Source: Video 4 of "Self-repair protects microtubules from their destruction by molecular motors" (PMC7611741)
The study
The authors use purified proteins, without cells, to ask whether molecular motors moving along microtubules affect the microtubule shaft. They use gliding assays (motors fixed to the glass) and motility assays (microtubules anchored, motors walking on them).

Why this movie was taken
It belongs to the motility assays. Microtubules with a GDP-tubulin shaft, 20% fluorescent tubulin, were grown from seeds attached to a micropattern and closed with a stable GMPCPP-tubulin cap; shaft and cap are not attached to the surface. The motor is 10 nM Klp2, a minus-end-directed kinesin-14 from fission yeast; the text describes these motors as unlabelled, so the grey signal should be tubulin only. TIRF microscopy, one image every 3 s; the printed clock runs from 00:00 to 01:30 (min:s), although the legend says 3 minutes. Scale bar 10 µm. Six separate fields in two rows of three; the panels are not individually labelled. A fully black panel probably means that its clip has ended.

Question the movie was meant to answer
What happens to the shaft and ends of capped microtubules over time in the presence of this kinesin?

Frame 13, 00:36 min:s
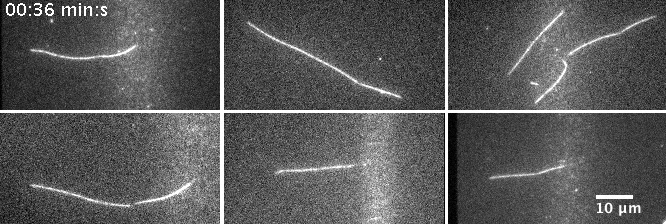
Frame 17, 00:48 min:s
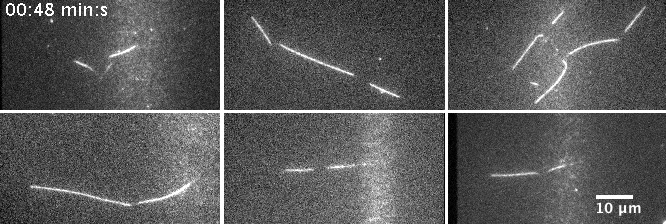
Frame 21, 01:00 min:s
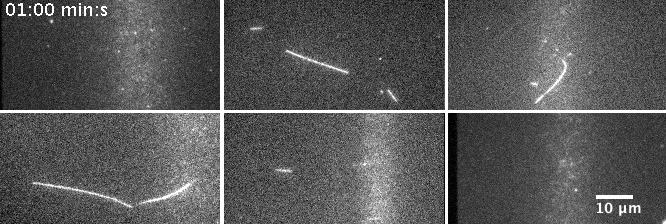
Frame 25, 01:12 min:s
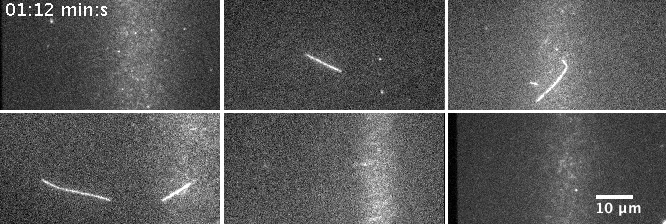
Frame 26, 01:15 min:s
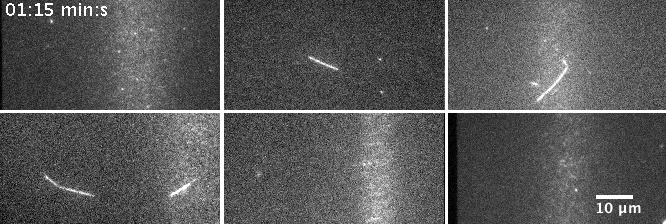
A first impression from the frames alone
Recurrent hinge about 2.5–4.5 µm from the outer tip, possibly at the junction between GDP shaft and GMPCPP cap. Seen: the upper left filament kinks sharply about 3.5 µm from its outer tip at 00:39 and keeps that kink at 00:42–00:45 (the earlier notes missed it). The lower middle filament kinks about 2.5–3 µm from its tip by 00:36–00:39 and keeps the kink while it breaks elsewhere. The lower left outer arm develops one about 4–4.5 µm from its tip at 01:15. Established: GMPCPP and GDP lattices differ in dimer spacing and stability, so their junction is a candidate for lattice mismatch. Inference: the cap junction may be a preferred damage site, distinct from the mid-shaft sites, with the stable cap acting as a rigid end piece. Klp2 stepping from cap to shaft could load it. The cap is not separately labelled, so its boundary is assumed. Other kinks lie about 10 µm from the tip, so this is not the only class.

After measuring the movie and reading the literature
Kinks near microtubule tips are probably shaft damage
Two of eight microtubules bend sharply about 3 to 4 µm from the free tip before vanishing; in the paper's two-colour movie a similar bend (one filament) lies well away from a cap only about 1 µm long, so these bends are probably in the ordinary shaft, where the authors already show breaks.

The question is whether capped microtubules hinge where the unstable GDP shaft meets the stable GMPCPP cap. The direct test, a separately coloured cap on these same filaments, cannot be run on this single-colour movie, and there is no motor-free field.

Sharp kinks near the tip are real in two of the three named filaments (two of eight in the movie). In the upper left one, the arm bends by 30-50° in frames 14-16, about 3.7 µm from the tip in the two best-fitted frames. In the lower middle one the hinge stays 3.0-3.5 µm from the tip while its angle grows from 19° to 44°, as a locally softened site would behave (inference). The lower left bend is weaker and its fitted position wanders between 3.3 and 5.2 µm.

The cap-junction reading is not supported by the nearest available test. In Supplementary Movie 5 and Fig. 2H the cap has its own colour. The one breaking filament kinks 4.3 µm from its tip, yet the cap is a spot 0.8 µm wide at the very end and the outer arm is shaft-coloured. Caps in all three filaments measured, in two movies, are about 1.5 µm or less, blur included. In the main movie brightness shows no step at 3-4 µm, although Methods describe fully labelled caps. This last argument weakens if the legend's 20% labelling applied to caps too.

Position does not look special. Hinges also occur roughly 10-14 µm from tips in three other filaments (by eye). At the published density of one break per 14 µm, about one site is expected 2.5-4.5 µm from seven tips, and two or more a quarter of the time; counting the weak third bend gives 0.08.

Against my reading: cap length comes from other experiments, and the lower left fragment left at frame 28 (3.2 µm) matches the outer arm at frame 27 (3.3 µm), as a stable end piece would. It is gone by frame 29, by loss or by drift.

The best explanation is shaft damage preceding breakage, which the authors report: fluorescence loss before breaks, bending before breakage in gliding, and the marked kink in Fig. 2H. What initiated each hinge, Klp2, light or a growth defect, is untested. A study of kinesin-driven buckling saw no kinked intermediates, in a different assay. Figs 4 and 5 were not viewed. I rate the finding as ordinary and already illustrated in the paper.

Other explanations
1. Hinge at the GDP/GMPCPP junction (first reader): about 8%. For: two kinks at similar distances (3.0-3.7 µm); the lower left remnant just described; P(>=3)=0.08 if the weak lower left bend is counted. Against: caps of about 1.5 µm or less in 3 of 3 filaments measured; no brightness step; the Movie 5 kink is in shaft-coloured lattice. Arm survival is not decisive: arms leave the TIRF field or may drift away.
2. Pre-existing defect or photodamage as the initiating cause: plausible and compatible with the best explanation; not separable here. The paper reports spontaneous loss and photodamage.
3. Motor bridging or transient sticking that bends a sound tip: about 5%. The lower middle hinge keeps its lattice position while its angle grows, which favours local softening (inference).
4. Display, drift or focus artefact: about 1-2% for upper left and lower middle (several consecutive frames, tens of degrees). Arm dimming is probably an out-of-plane TIRF effect (inference).

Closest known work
PMC7611741 (source, opened): nearest. Same phenomenon, Fig. 2H/Movie 5, kink in shaft away from a labelled cap. Left as new: only the measured hinge distances and growing angle in 2 filaments of Movie 4, which is detail rather than a new finding.
PMC13159159 (opened, passages): kinesin-driven buckling of capped GDP microtubules breaks them at high curvature; it reports no intermediate locally kinked states, unlike the hinges here, but with kinesin-1 and imposed buckling.
PMC13345139, PMC10022682, PMC7280784 (search abstracts only): motor-induced or other lattice damage and repair.
PMC6924994 and PMC4620915: tried, not in the open collection, not read.

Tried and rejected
Two-segment fits to whole filaments were dominated by natural curvature for upper left and lower left. The first polyline fit started from wrong coordinates in the lower middle (LM13 and LM16-LM22 invalid) and was repeated. Movie 5 kink distances at frames 25-26 (3.5, 3.8 µm) used a tip position valid only for frames 27-28 and are not used. Arm survival as a GMPCPP test: inconclusive. Movie 10: interval too long. Movie 7 cap width not quantified.

